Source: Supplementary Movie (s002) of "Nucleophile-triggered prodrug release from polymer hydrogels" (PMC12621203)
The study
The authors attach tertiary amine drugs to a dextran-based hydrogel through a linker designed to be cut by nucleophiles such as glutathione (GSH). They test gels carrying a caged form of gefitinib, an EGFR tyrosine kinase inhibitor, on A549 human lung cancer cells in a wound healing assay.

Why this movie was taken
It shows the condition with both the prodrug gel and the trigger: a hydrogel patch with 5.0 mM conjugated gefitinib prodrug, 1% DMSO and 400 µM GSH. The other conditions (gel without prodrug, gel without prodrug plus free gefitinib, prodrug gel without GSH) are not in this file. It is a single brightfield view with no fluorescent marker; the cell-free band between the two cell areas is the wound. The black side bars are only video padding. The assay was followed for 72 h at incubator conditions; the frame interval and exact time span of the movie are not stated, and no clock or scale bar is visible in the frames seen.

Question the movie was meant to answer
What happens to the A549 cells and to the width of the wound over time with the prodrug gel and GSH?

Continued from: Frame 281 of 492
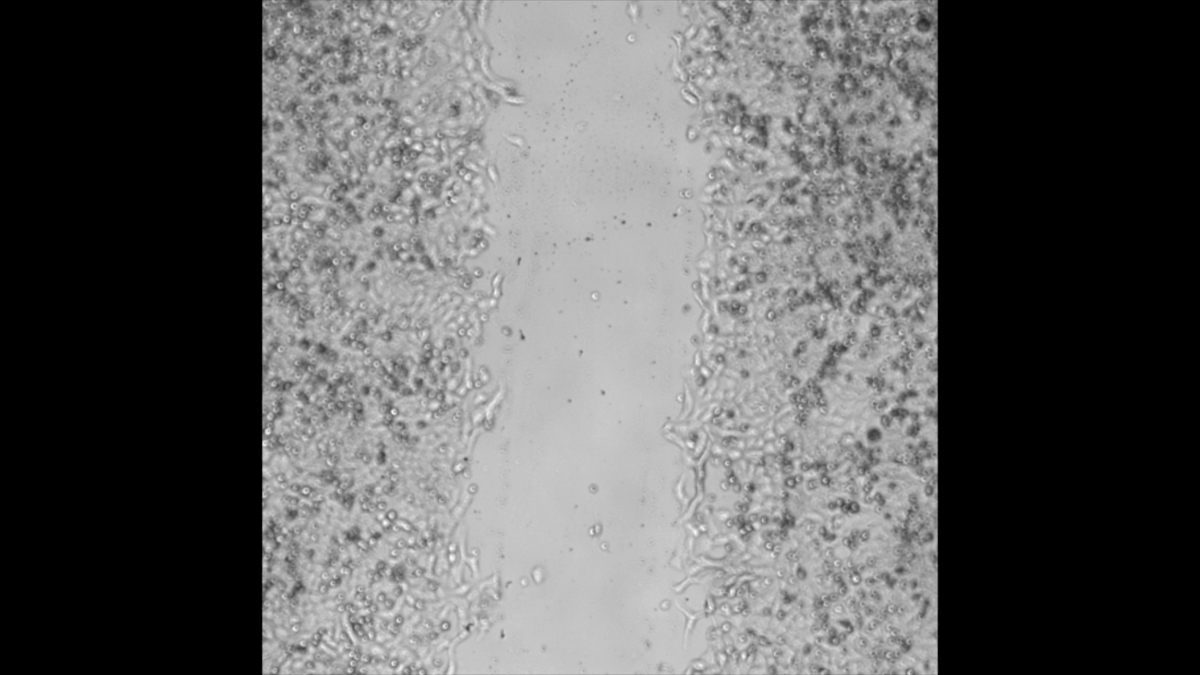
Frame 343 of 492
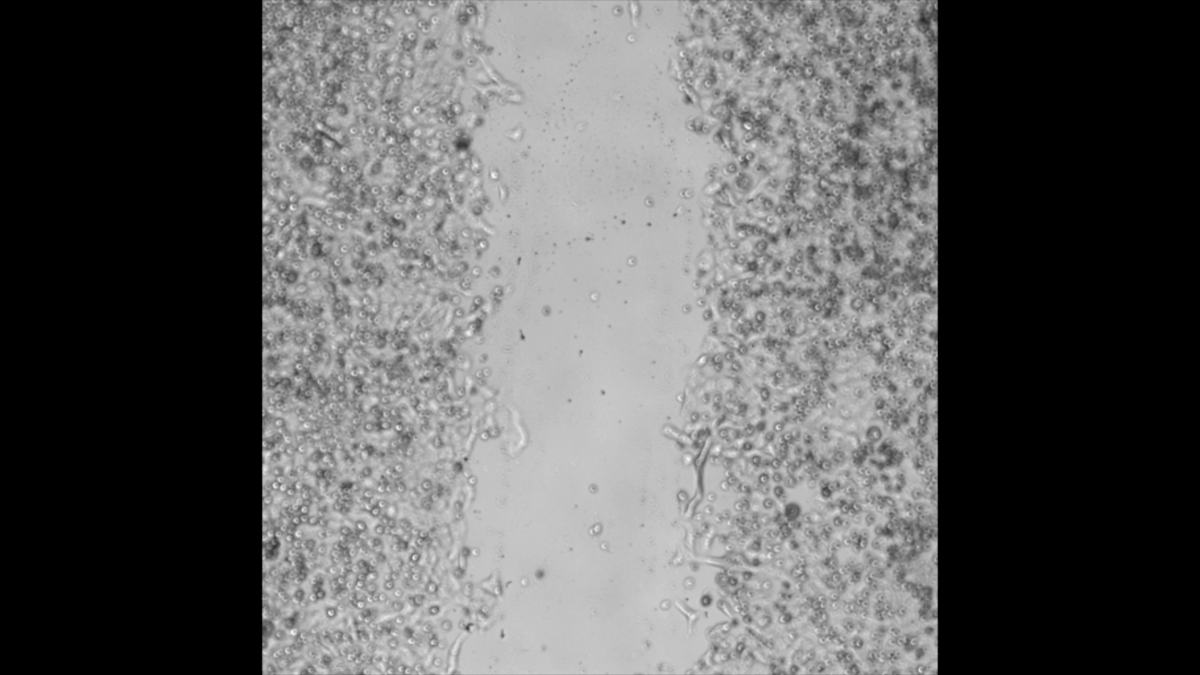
The A549 sheets now fail from within: over about nine hours most of the flat cells still visible behind the margins give way to small, round bodies, and bare spaces open between them in the right sheet. Because the round bodies fill the places the flat cells held, many are probably sheet cells that rounded where they stood, besides any lying above. Detachment or death is now a better explanation than slow migration alone.

Closure has stopped, and the mean width hardly changes. The right edge recedes locally at the notch near the top and around mid-height, and several elongated edge cells shorten or round up, as expected when adhesions fail. Along the lower right pocket, the wound-side cell gives way to a rounded body, while the thick strand behind it persists.

One left edge cell does the opposite: early in the interval the tilted spindle leaves the sheet, becomes a pale, flattened crescent just ahead of it, then stays put. Some motility remained, but no followers came.

The two small bodies in the gap have neither spread nor separated, which favours death over division. Released gefitinib is a possible cause; crowding, depleted medium and gel or DMSO effects still need controls.

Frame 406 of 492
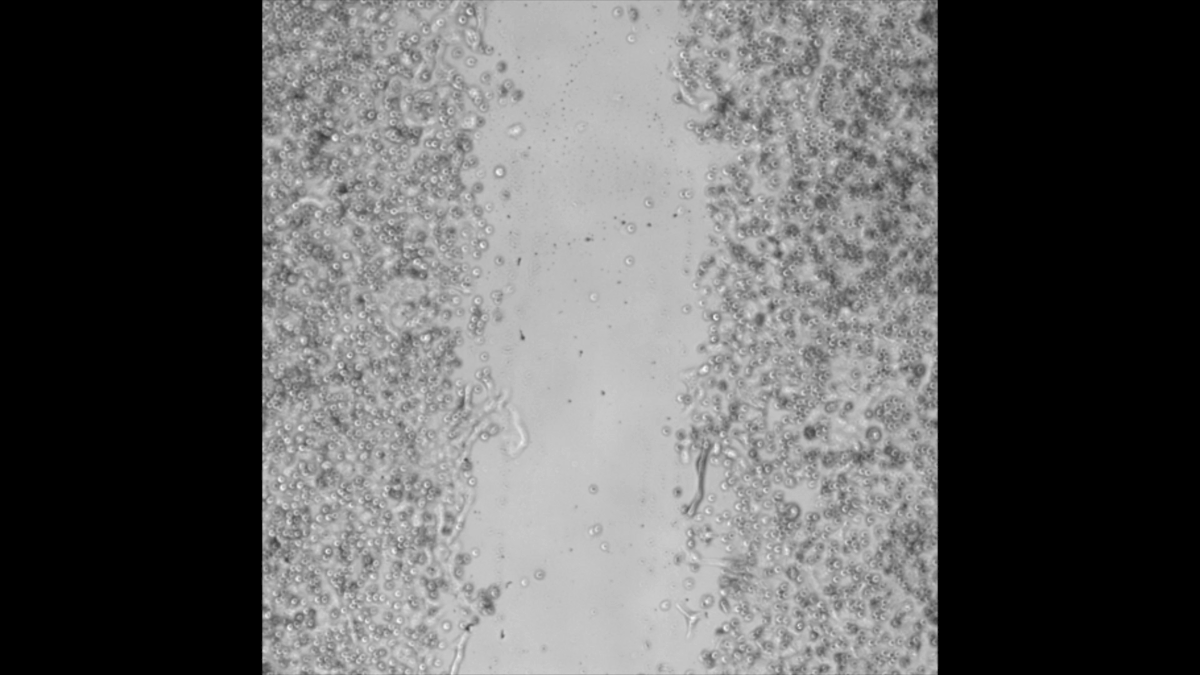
With the interior of both A549 sheets already rounded, the extended cells at the margins now follow one after another, and the wound stays open. Near the top of the left margin, the long process thickens, then breaks into a cluster of dark, round bodies. Below it a spindle-shaped cell rounds up early, and late on so does the elongated cell at the top of the gap. On the right, the notch deepens and the horizontal strand by the lower pocket frays but is not yet gone.

Rounding followed by fragmentation fits apoptosis, in which caspases cleave ROCK1 and drive forceful contraction and blebbing [PMC8087448], but no death marker confirms it. The left crescent and a branched cell near the lower right margin keep their outlines, so they are immobile; whether alive cannot be told.

These KRAS-mutant cells tolerate moderate gefitinib in other work: 7.5 µM left about 59% viable, and 5 µM gave under a tenth apoptotic [PMC10580381]. Rounding this complete would need a much higher, partly off-target dose, which a millimolar prodrug gel might supply, or another cause. The controls must separate drug from gel, DMSO or depleted medium.

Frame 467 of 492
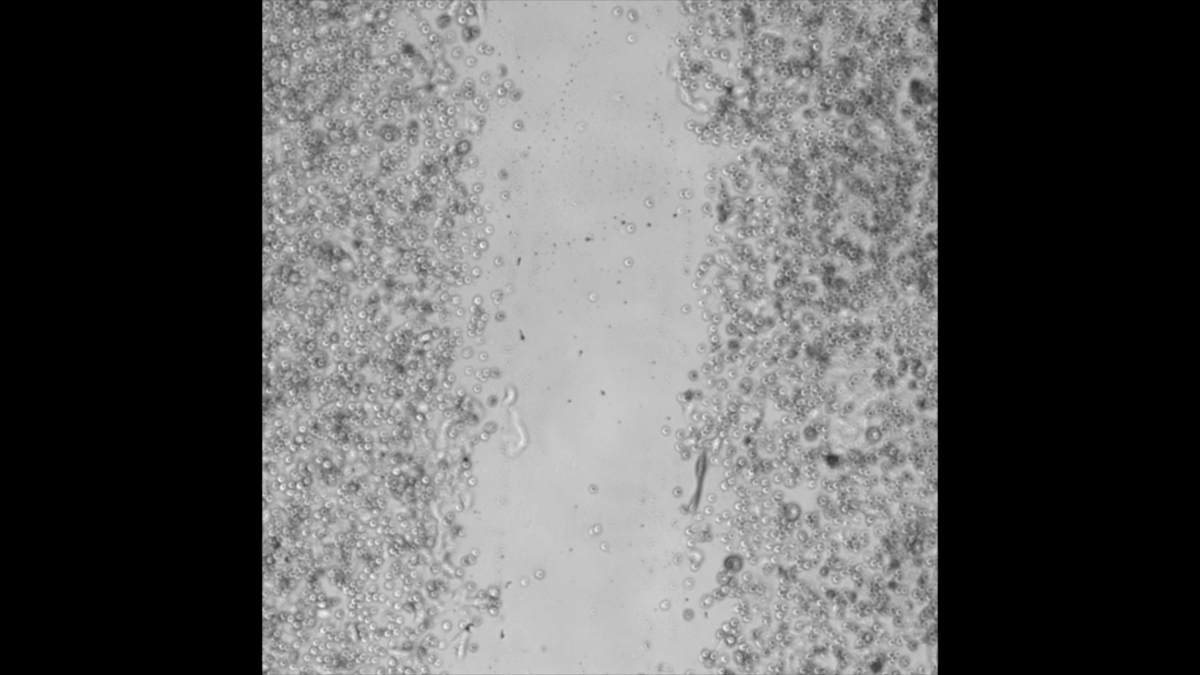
The A549 sheets continue to come apart: the last spread cells are being lost while the wound stays open at almost the same width. On the left, the long strands beside the crescent retract or break by mid-interval, leaving a small isolated body near its upper end. A pale cell ahead of the upper left margin holds until mid-interval, then is replaced by a dark, round body, consistent with failing adhesions and contraction or death.

Near the lower right, the branched cell collapses within about an hour early in the interval: its arms vanish and a dark, round body remains exactly where its centre was. It therefore rounded up in place instead of migrating or floating away, probably as its adhesions gave way under actomyosin tension. In the same hour the remains of the horizontal strand disappear and a larger dark body sits at its sheet end and stays; it may be the contracted strand or a clump that settled.

The crescent remains, and the thick right strand thins at its ends around a swollen middle without advancing. Rounding clearly does not always mean release. Cytotoxicity from released gefitinib remains plausible, but GSH-dependent release still needs the controls.

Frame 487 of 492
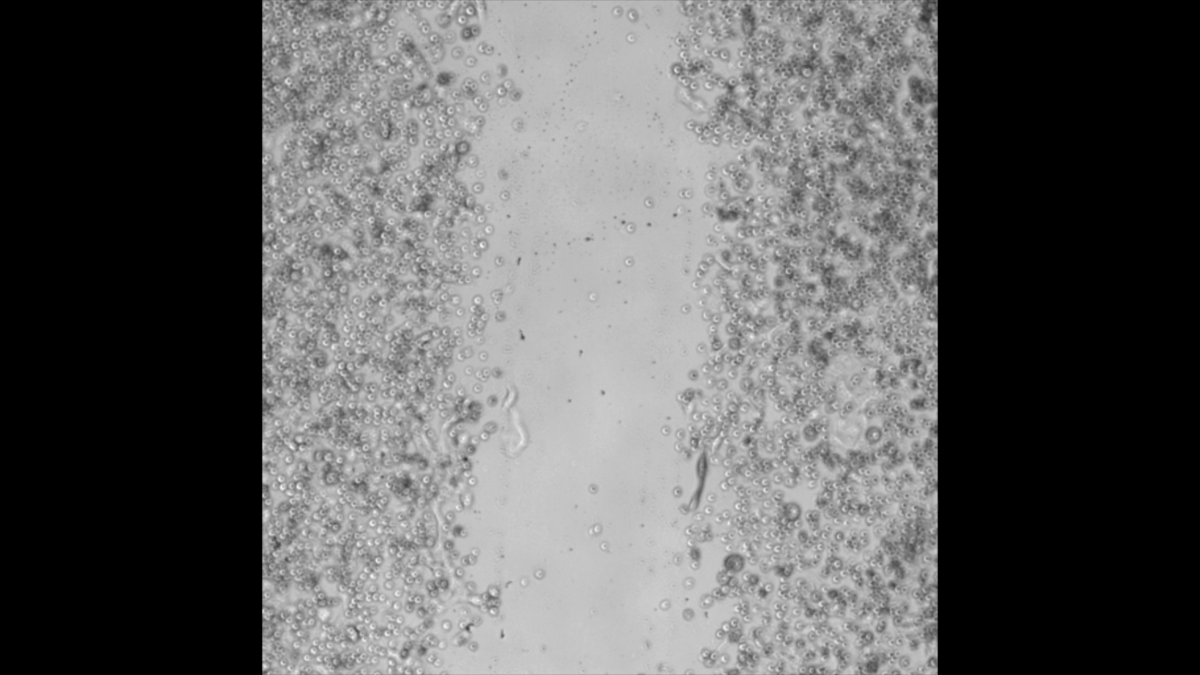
The A549 sheets are no longer closing the wound; both margins hold their places while a few remaining extended cells are lost or collapse. Most rounded edge cells stay exactly where they were, so they are still attached, stuck to debris or simply settled, and position alone does not show they are alive.

Near the lower left margin, a pale spindle disappears late in the interval, and low on the right a pale, curved cell is replaced by a dark, compact body. Both fit failing adhesions followed by contraction or death, though a floating body could have covered the second. Inside the right sheet, a dark clump that had held still vanishes in the last step, so it was probably only loosely held. The crescent and thick right strand barely change.

Early migration, then stalling and widespread rounding, fits delayed cytotoxicity better than a purely anti-migratory effect. Gefitinib release remains a plausible cause, but this movie cannot establish its dependence on GSH.

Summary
A549 sheets close a wound when edge cells build actin protrusions, grip the substrate and move forward with their neighbours, while division adds cells behind. EGFR normally supports this, although mutant KRAS can sustain ERK signalling without it. Both sheets hardly moved at first (frame 6), then migrated together and kept dividing. The wound had narrowed by about 7% at frame 41 and by nearly 30% at frame 158. Leader-like protrusions were sparse and often stalled.

Advance slowed gradually, to about half its pace by frame 219, and had stopped by frame 281, while round cells accumulated. Doublets typical of division were still appearing shortly before frame 219. Between frames 281 and 343 most remaining flat cells inside the sheets gave way to round bodies; the extended edge cells followed through frames 406–487, some breaking into dark bodies. This fits failing adhesion and probably death, perhaps apoptosis.

No clock is shown, but the 492 frames hold only 72 distinct images, so a 72 h assay means about one an hour. Migration then lasted roughly 30 h, the stall fell between about 32 and 41 h, and rounding was widespread by about 50 h.

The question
Partly answered. With prodrug gel and GSH, the A549 cells first narrow the wound by nearly 30% (frames 1, 41, 158) and by about a third at frame 219, then stall (219–281), and finally round up and probably die, leaving it open (343–487). Migration and division through the first day argue against an early, complete block of either. The sequence suggests delayed cytotoxicity and would fit gradual release of gefitinib. Early slowing from EGFR inhibition cannot be judged without the untreated rate.

The movie does not show that GSH cut the linker, that gefitinib caused the rounding or that the cells are dead. In other work 7.5 µM gefitinib leaves about 59% of A549 viable [PMC10580381], so near-complete rounding would need a much higher dose or another cause. The gel-only, free-gefitinib and no-GSH conditions, plus a viability marker, are needed.

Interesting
1. The wound border outlasts the sheet. Most rounded edge cells stay in place, so width barely changes from frame 281 to 487 while the epithelium fails. Width alone could therefore mistake death for blocked migration. I am confident of the rounding, less so of death. Annexin V, a caspase-3/7 reporter and propidium iodide during imaging would test it.

2. A few cells stay extended after their neighbours round, notably the left crescent and the thick right strand (343–487). They could be drug-tolerant cells, or dead remnants still anchored. A branched cell near the lower right margin also stayed extended, then collapsed into a round body in place soon after frame 406, so a lasting outline need not mean a lasting survivor. A viability dye, then washout and regrowth, would separate these.

3. Dark, round cells accumulate on the right sheet about three hours ahead of the left between the first and second day. This could reflect drug spreading from a nearby gel, or local crowding, since the right already had more at frame 1. Confidence is low; moving the patch and mapping death against distance and cell density would test it.

